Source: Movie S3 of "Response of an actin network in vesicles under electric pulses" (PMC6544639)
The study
The authors build giant unilamellar vesicles (GUVs), cell-sized bags of DOPC lipid, with or without an actin network under the membrane as a simple model of the cell cortex. They apply electric pulses of the kind used to permeabilize membranes and compare the responses. No living cells are involved.

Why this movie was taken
It is part of the confocal experiments that follow membrane and actin together. It shows one actin-containing GUV. Red is the membrane (rhodamine-labelled lipid); green is the actin (rabbit muscle actin, part of it labelled with Alexa Fluor 488), polymerized and bound to the inner membrane with magnesium ions. Each pulse lasts 500 µs; in these experiments pulses are about 1 min apart, and the text cites this movie when describing pulses of increasing strength. The voltages used here and the field direction are not stated. Single merged view; title text covers the opening. The movie spans 378 s of real time, sped up 34 times. Scale bar 5 µm.

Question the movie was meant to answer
How do the actin network and the membrane of a GUV respond to electric pulses?

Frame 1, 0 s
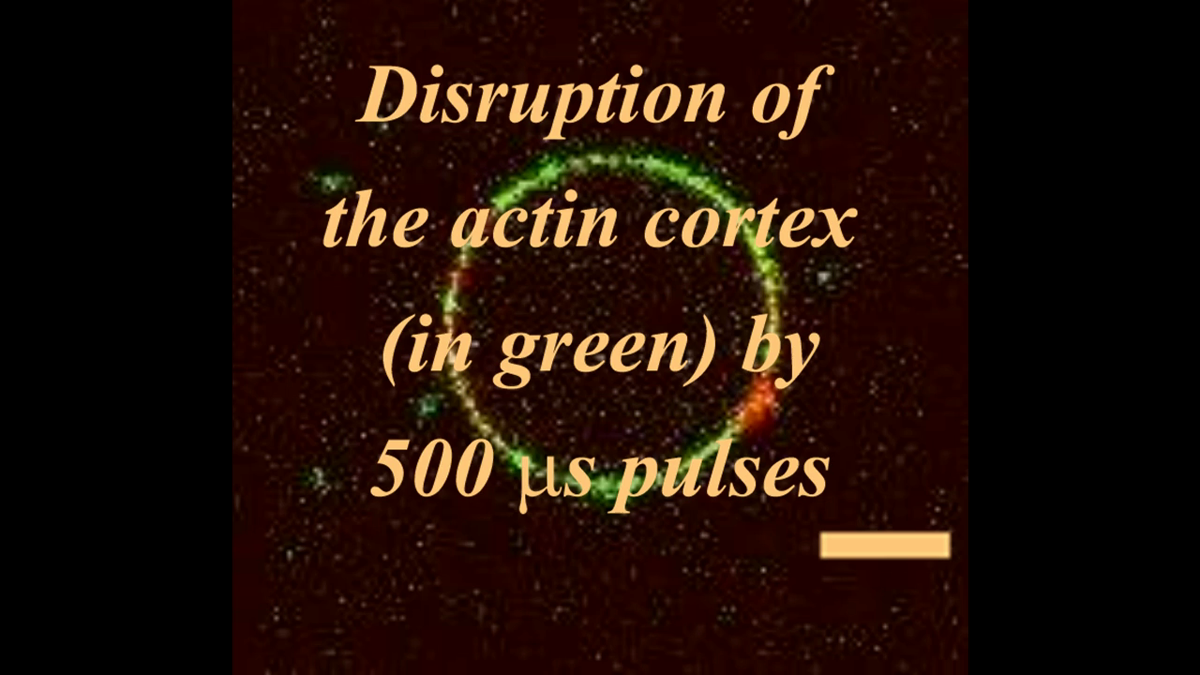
The vesicle is a minimal model of a cell's surface: a DOPC bilayer lined by a thin shell of actin filaments. Magnesium ions help actin polymerize and probably bridge the negatively charged filaments to the lipid headgroups. There are no motors, membrane proteins or repair machinery, so any response must come from physics: lipid flow, pore opening and closing, and filaments breaking, detaching or depolymerizing.

A pulse charges the insulating bilayer like a capacitor, most strongly at the poles facing the electrodes. The resulting stress squeezes and stretches the membrane, and in other work pores open at around 1 V across it. The experiment asks whether the actin shell resists this load, and whether it survives.

At present the vesicle looks intact, round and about 13 µm across. Labelled actin follows almost the whole rim while the lumen is dark, so most detectable actin is at the membrane rather than free inside. The cortex is uneven, with strong actin arcs at the top and bottom and a thinner, lipid-mixed rim along the sides, although light polarization could contribute to this pattern. A lipid-rich clump on one lower flank is probably an attached small vesicle or a membrane fold. Nothing here yet shows a pulse response.

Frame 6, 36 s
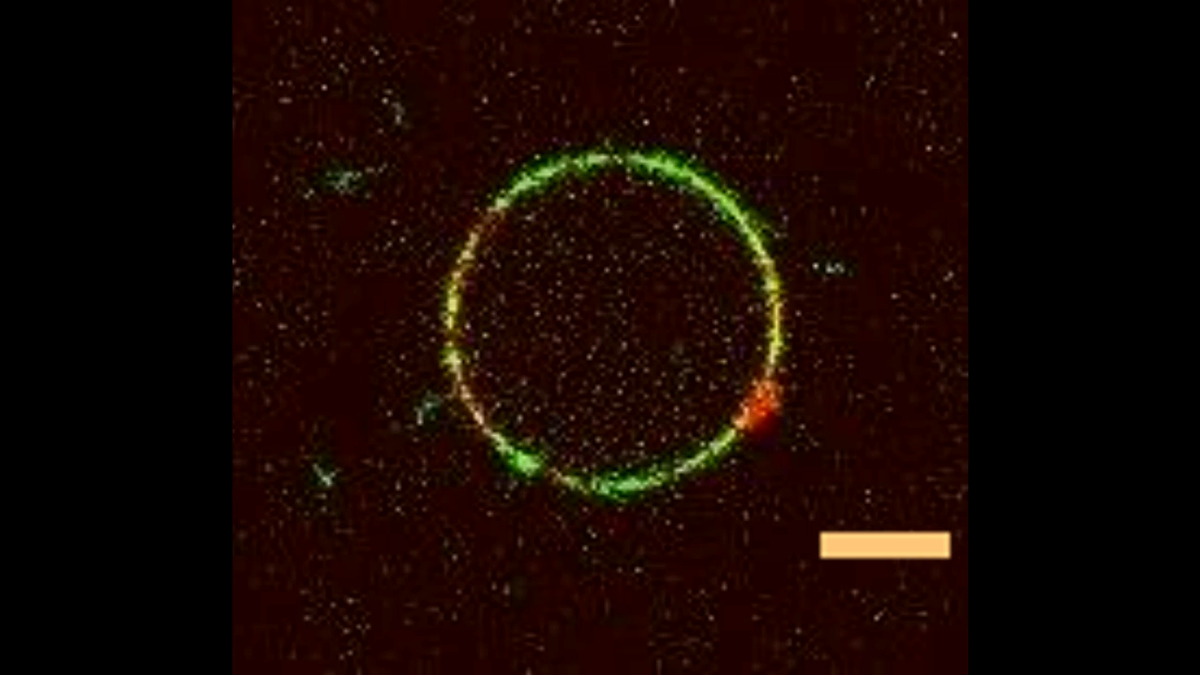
The vesicle still shows no pulse response: it remains round, its diameter is unchanged, and the cortical actin stays on the membrane around a dark lumen. With the title gone, the cortex can be read more completely. Actin is continuous from the top down the flank above the lipid clump, so the earlier picture of two thin sides needs correcting: the actin-poor, lipid-dominated stretches lie mainly on the opposite flank. A dense patch low on that flank is separated from the bottom arc by a short gap in actin, while the lipid rim runs on across it.

The shell is therefore probably a patchwork of adsorbed filaments and bundles rather than a uniform sheet. Such gaps could be weak points under load, but they precede any visible damage, so later ones must be compared with this baseline. The title section may contain repeated images, so it is weak evidence for how static the cortex is.

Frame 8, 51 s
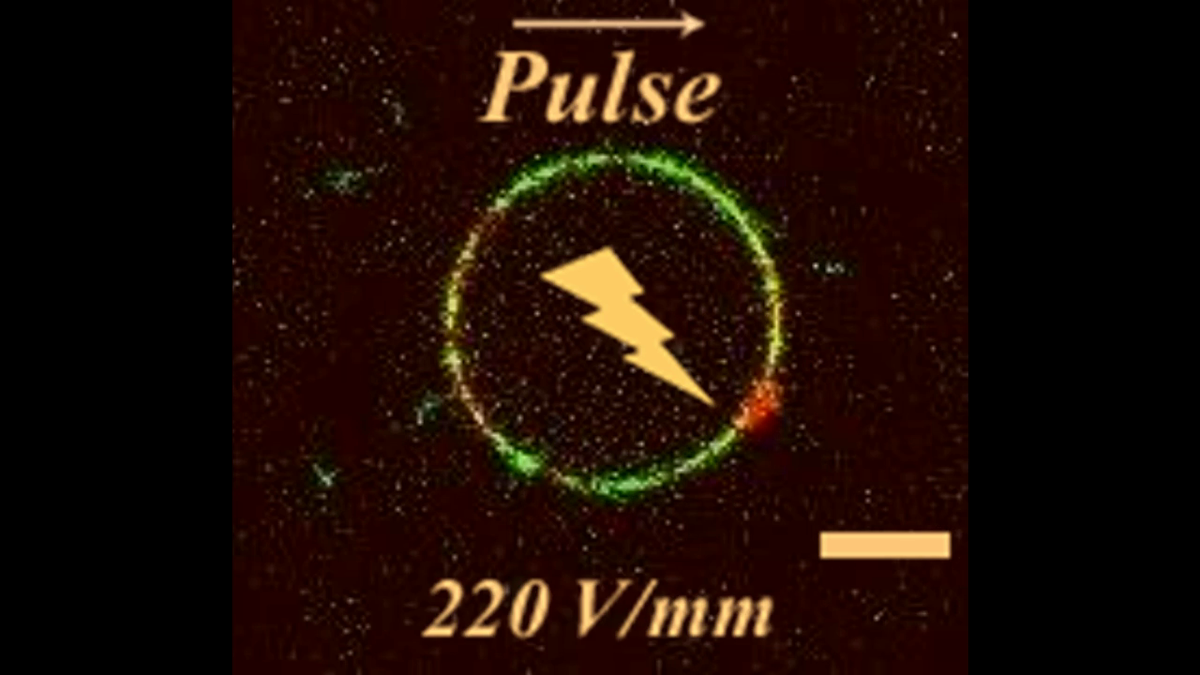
The vesicle is about to be, or is just being, loaded by the first labelled pulse, 220 V/mm, but no response can be read yet: the annotated image repeats the 36 s view, so its unchanged rim does not show that the shell resisted.

The arrow probably marks the field, because in the study's high-speed movie of an actin vesicle the same arrow runs from the positive to the negative electrode. The two side flanks are then the poles, including the actin-poor flank and the one carrying the lipid clump. A fully charged bilayer on a 13 µm vesicle would reach roughly 2 V there, by the standard estimate for an insulating sphere. That exceeds the usual pore-forming threshold, so transient poration is plausible, though 500 µs pores could close between frames.

In the one distinct view, at 44 s, the vesicle keeps its size and roundness. Actin partly fills the gap beside the low patch, but that gap remains the weakest point between the patch and the bottom arc, so the patchwork looks largely fixed.

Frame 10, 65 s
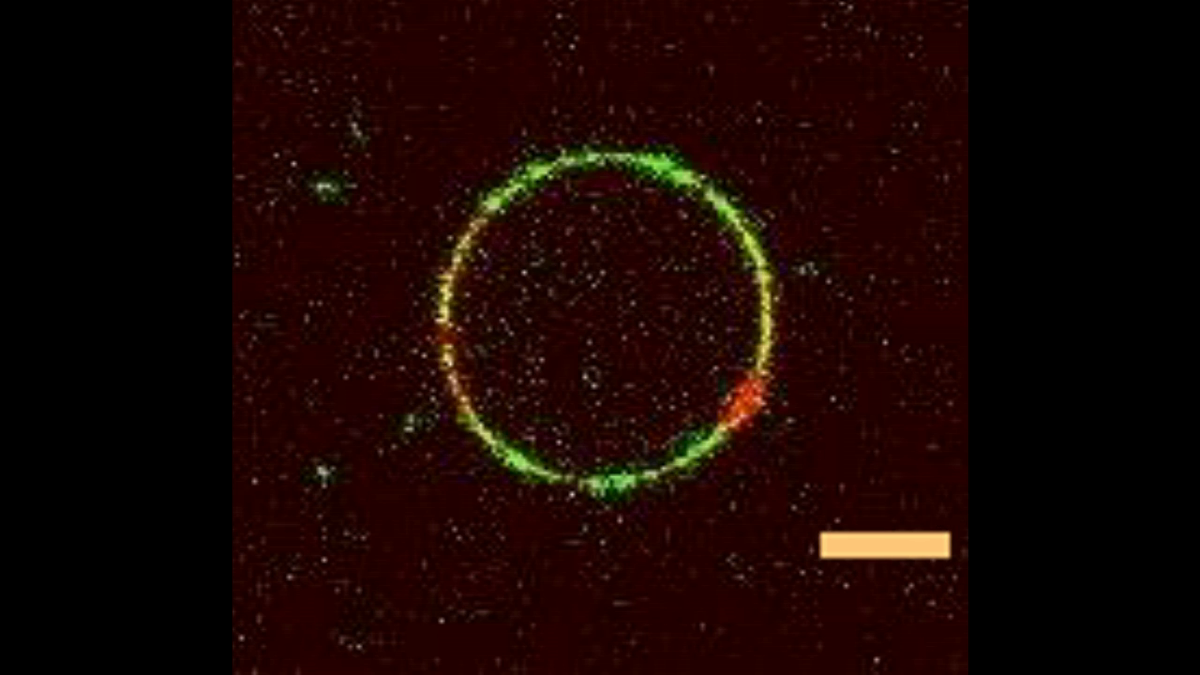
The vesicle has come through the 220 V/mm pulse with its membrane and actin shell still together: in this first fresh view after the pulse label, it is round and has kept its diameter within error. A 500 µs pulse could have deformed or porated it briefly. In the study's high-speed movies an actin vesicle lengthens about 7% along the field, and an empty vesicle at 220 V/mm regains a round, even rim within about 20 ms. Any such event would be over before this image, so transient poration is neither shown nor excluded. The unchanged size argues against substantial lipid loss.

Actin still lines the membrane and the lumen has not brightened, so there is no sign of wholesale detachment or depolymerization. The bottom arc looks more broken into patches, and a tiny lipid-only spot sits on the actin-poor flank, probably a pole. That stretch was already weak in actin and the cortex varied before the pulse, so neither is clear damage.

The lipid clump, which bulged outside the rim, now lies about 0.25 µm further in, along the membrane, and is slightly brighter; it may have reoriented.

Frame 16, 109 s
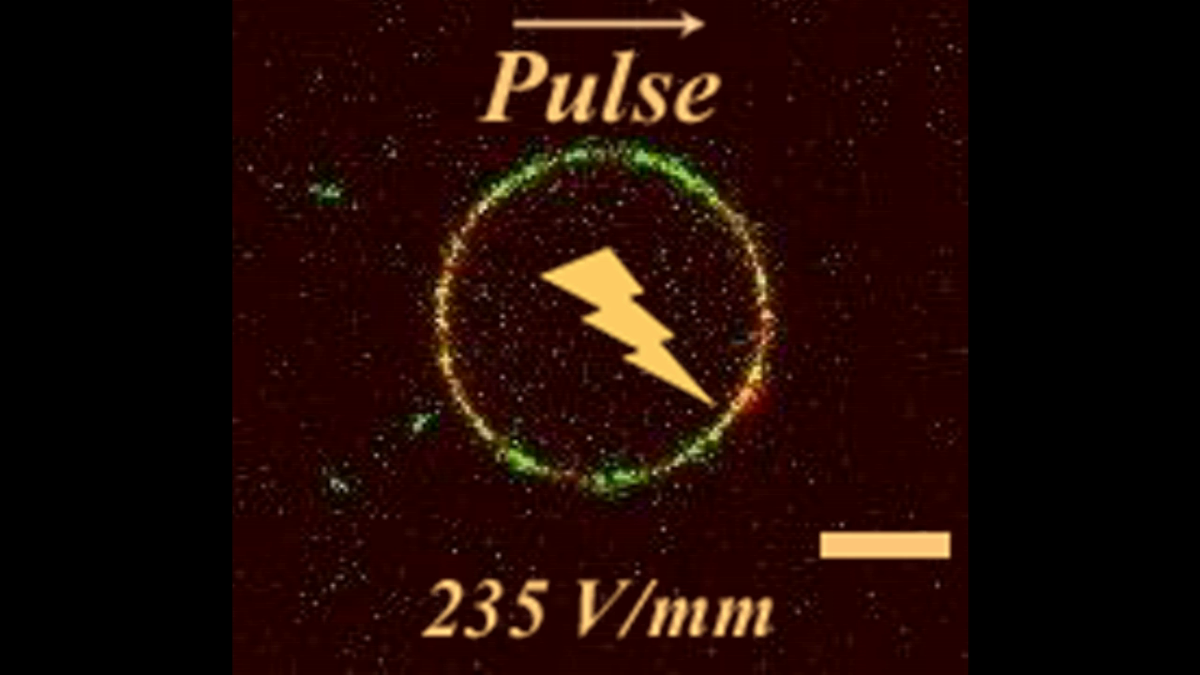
The vesicle stays intact and round at the same diameter, but its shell now shows less actin as it meets the second labelled pulse, 235 V/mm, only about 7% stronger than the first. For more than 20 s after the post-pulse view the shell barely changed. Then, between 87 and 94 s, actin thinned abruptly on the clump-bearing flank and has stayed weak there, leaving it mainly in patchy top and bottom arcs.

That flank faces an electrode if the arrow marks the field, so delayed loosening of loaded filaments is possible. However, the step came well after the 220 V/mm label, and the lipid clump shrank at the same time. A slight focus change or vesicle rotation could explain both, with bleaching adding to the dimming. The lumen does not brighten, so released actin is not evident, though dilution could hide it.

The lipid-only spot on the opposite flank has largely blended back into the rim, arguing against a lasting hole. This view cannot yet be credited to the 235 V/mm pulse.

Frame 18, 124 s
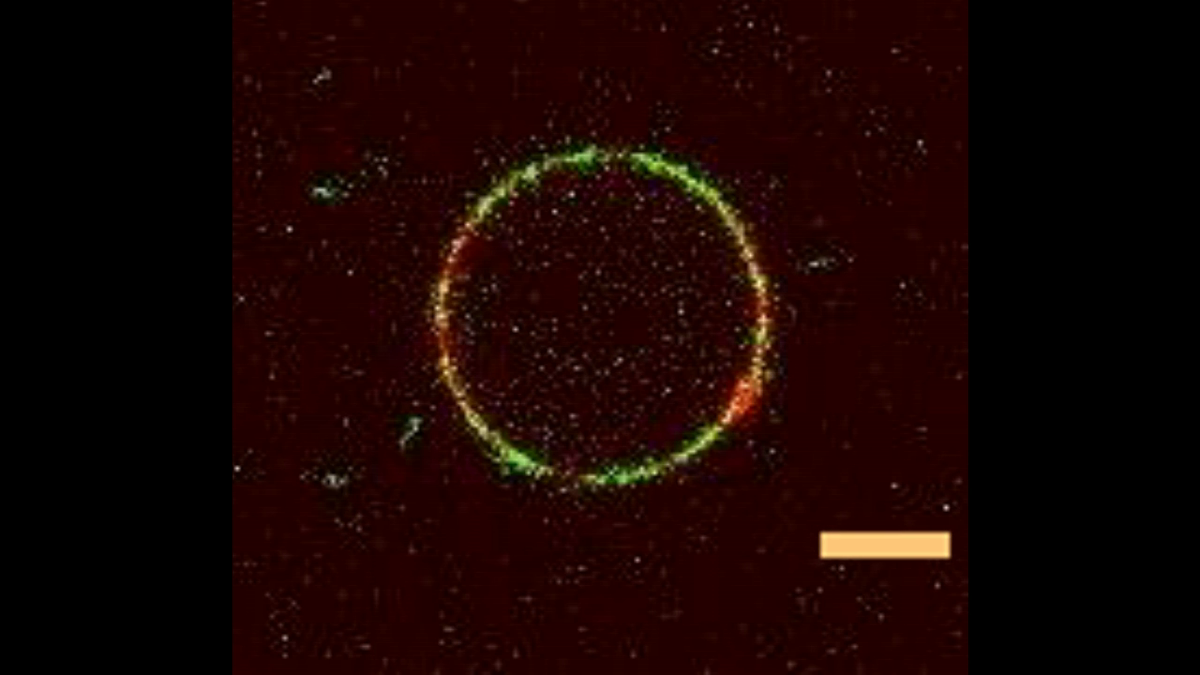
The vesicle has also come through the 235 V/mm pulse as a closed, round sac with a continuous lipid rim and a dark lumen, but it is slightly smaller. Its diameter was level up to the 109 s label view and is now about 0.1 µm, or 0.8%, less, so that label view probably preceded the pulse. Loss of a little lipid is plausible: in other work, fluid vesicles given 500 µs pulses shed small vesicles or tubules that stay attached, and remain round (PMC5859178). Movement of about 0.8 µm out of the image plane could mimic the drop.

The lipid clump brightens by about half and returns to the membrane line, as after the first pulse. Shed or folded membrane may gather there.

The actin shell shows no clear further loss. Actin partly returns beside the clump, but the upper part of that flank keeps most of its earlier thinning although its lipid is steady. Focus alone therefore explains that thinning poorly.

The main patches and the narrow gaps between them stay in place across the pulse, suggesting that the filaments are held firmly and do not flow freely with the fluid lipids. Short lipid-dominated stretches now show on the actin-poor flank, probably a pole.

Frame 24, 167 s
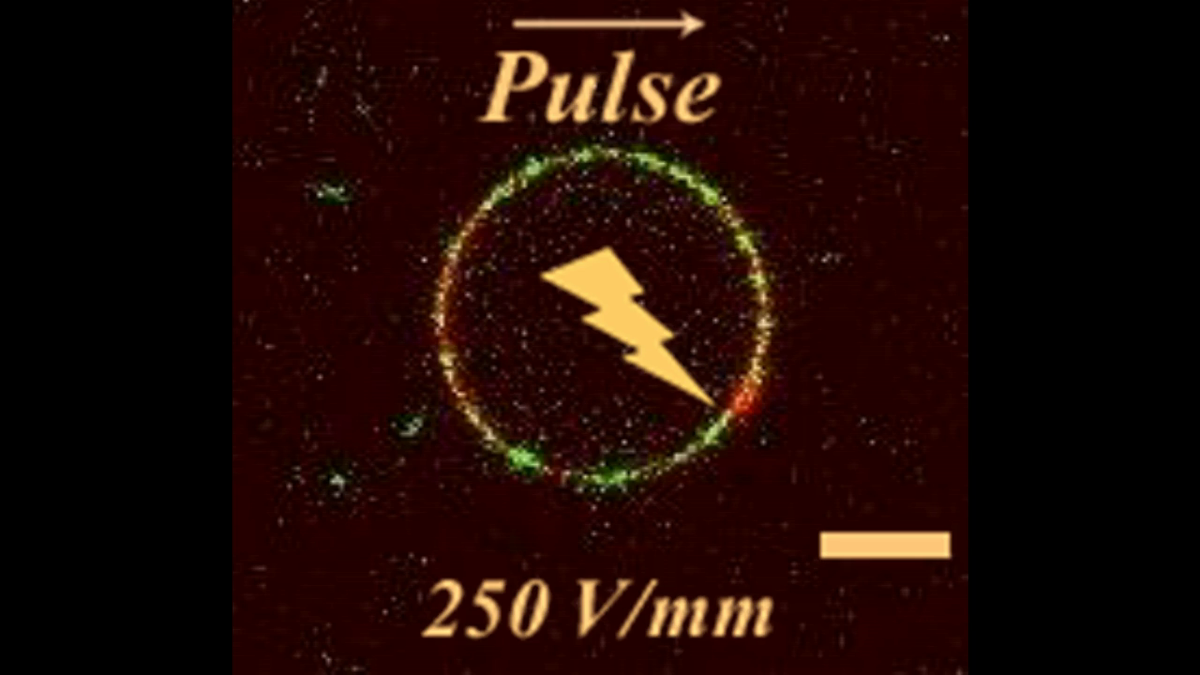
The vesicle holds its membrane and broad actin shell for the roughly 40 s leading into the 250 V/mm label. It stays round and dark inside, at the slightly smaller diameter it took after the 235 V/mm pulse, so there is no sign of slow membrane loss or progressive shell collapse between pulses.

The broad top and bottom actin arcs and the lipid clump keep their positions, so the vesicle has not rotated appreciably in the image plane. Within the arcs the small gaps vary in depth from view to view, but they stay in the same places, including those at the top and beside the low patch. A fine pattern that lasts this long supports filaments bound firmly to the membrane and not drifting in it, though polarization could contribute to the broad arcs.

At the label, the upper arc looks thinner and more beaded, and the low patch more compact. This is close to the earlier flicker, and the view probably precedes the pulse because diameter and clump have not yet changed. A fully charged bilayer would now reach about 2.4 V at the poles, so brief poration remains plausible but unseen.

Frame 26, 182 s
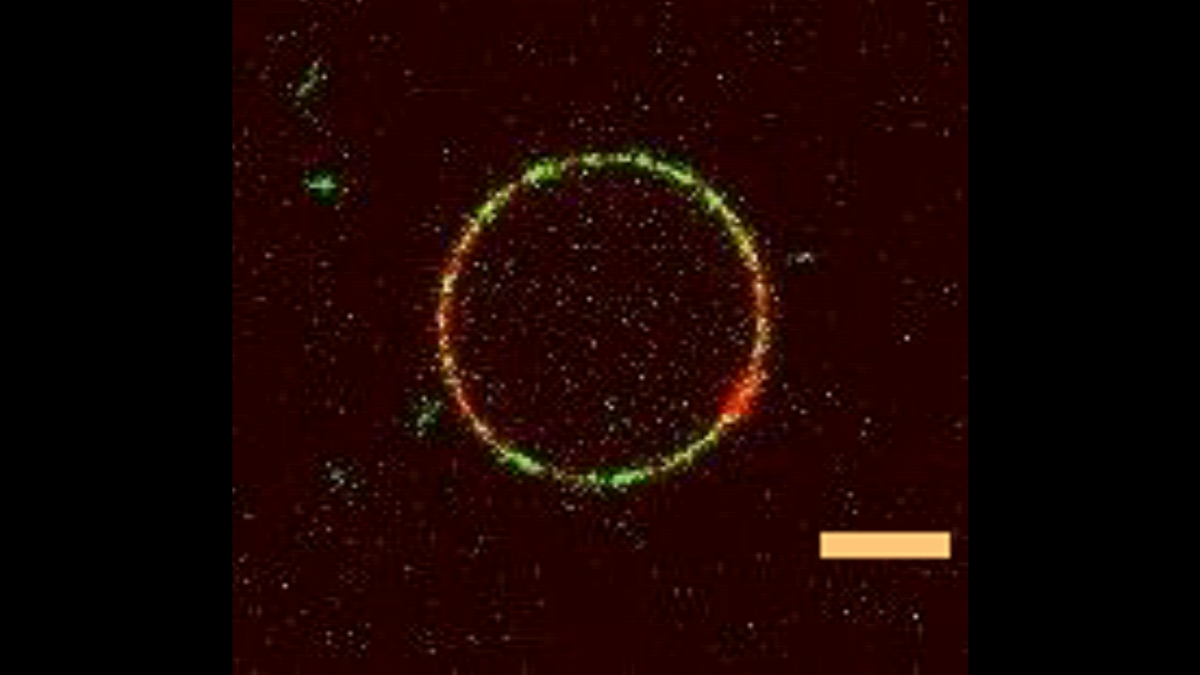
The vesicle has survived the 250 V/mm pulse as a closed, round sac, but it has again become slightly smaller, by about 0.1 µm or 0.7% in diameter. The lipid clump is larger and about half again as bright, and it moves inward onto the membrane, as it did after the 235 V/mm pulse. The repeat makes a pulse-linked response likely, perhaps membrane expelled from the smooth rim into a fold or attached vesicle. A slight jump of the vesicle out of the image plane could produce both changes, so lipid loss is not proved.

Actin weakens locally on the clump-bearing flank, mainly along the stretch facing an electrode if the arrow marks the field. That short stretch loses about a quarter of its signal while its lipid stays steady, and turns lipid-dominated. Electric stress peaking at the pole may have broken or detached filaments there, but this flank has fluctuated before, so only lasting thinning would support damage.

The top arc is about as strong as at the label, and the whole rim loses only a few percent. The lumen shows no gain in actin, and poration remains unseen.

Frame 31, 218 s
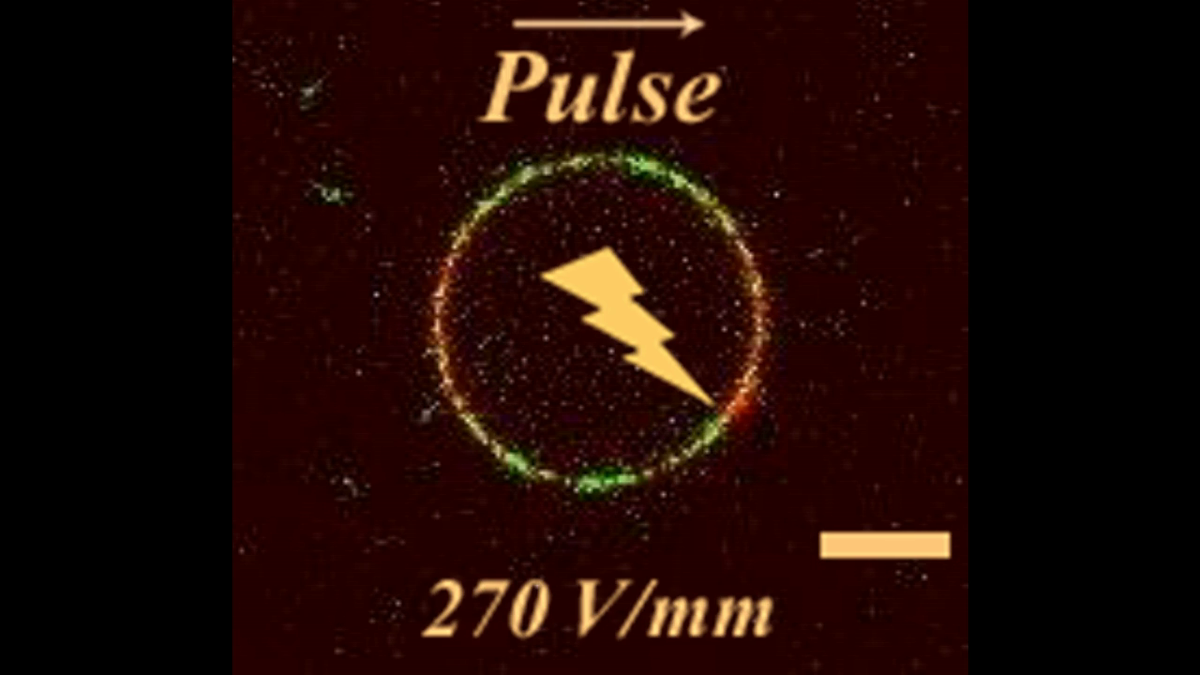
The vesicle carries its membrane and actin shell through the roughly 36 s leading to the 270 V/mm label, so the 250 V/mm pulse has not set off a slow collapse. It stays round with a dark lumen, and its diameter averages about 0.5% below the level before that pulse. The small shrinkage has therefore largely lasted, whether it reflects lipid loss or a slightly different section through the vesicle.

The lipid clump stays bright until about 196 s, then dims and bulges outward again by 218 s, much as it did in the minute after earlier pulses.

On the clump-bearing flank, the thin stretch at the probable pole keeps about a sixth less actin than before the pulse, more than the rim as a whole has lost. The flank above it fluctuates. This persistence leaves local filament loss possible, but one small stretch cannot separate it from bleaching plus a changed section. The main bottom patches hold their places, consistent with actin still bound to the membrane.

A fully charged bilayer would now reach about 2.5 V at the poles. Brief poration is plausible, but this view probably precedes the pulse.

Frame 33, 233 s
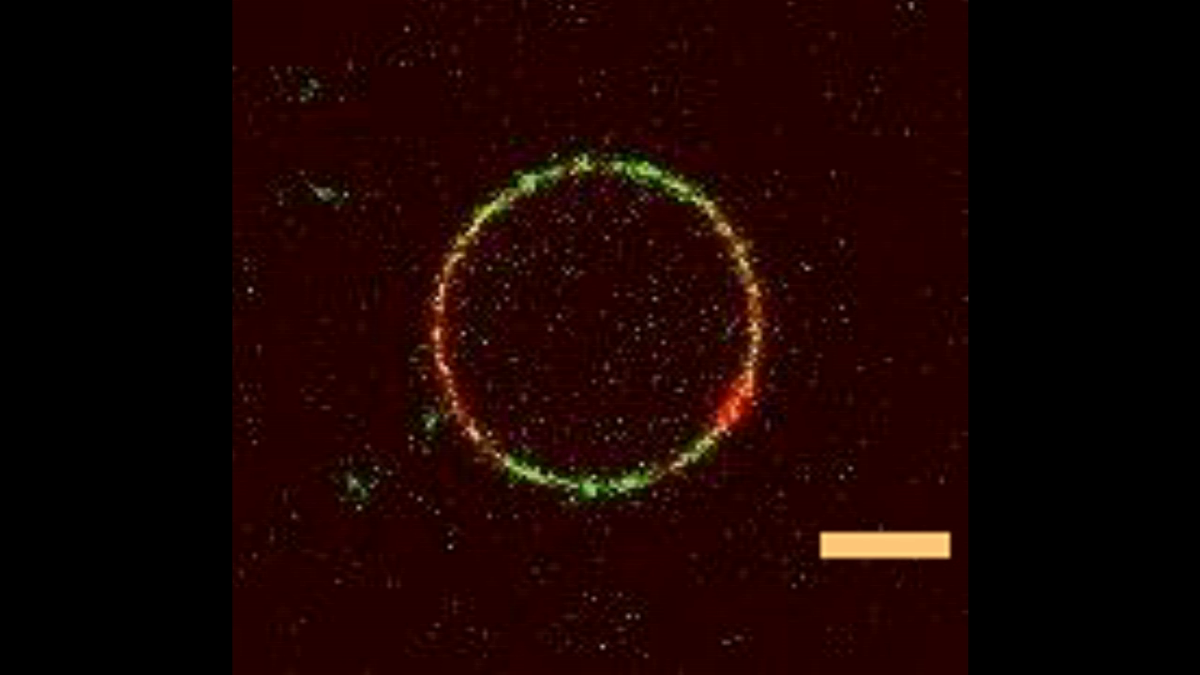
The vesicle has come through the 270 V/mm pulse as a closed sac with its actin shell still attached: in the first fresh view afterwards the lipid rim is continuous and the lumen has gained no clear actin. Any pores have probably resealed, since line tension can close small ones within milliseconds.

The response to the 235 and 250 V/mm pulses repeats. The diameter drops by about 0.1 µm, or 0.8%, the vesicle stays round to within 1%, and the lipid clump brightens by about 70% and lies flatter against the membrane. Pulses probably push a little membrane out of the smooth surface into this fold or attached vesicle. The vesicle also jumps about 0.2 µm across the arrow, however, so a small out-of-plane shift at each pulse remains an alternative.

The actin signal of the whole rim hardly changes across the pulse. Actin does thin by about a quarter on the lower part of the flank opposite the clump, while the broad top arcs persist and the gap between the low patch and the bottom arc becomes shallower. Some filaments may have detached at that probable pole, but earlier local thinning has sometimes recovered.

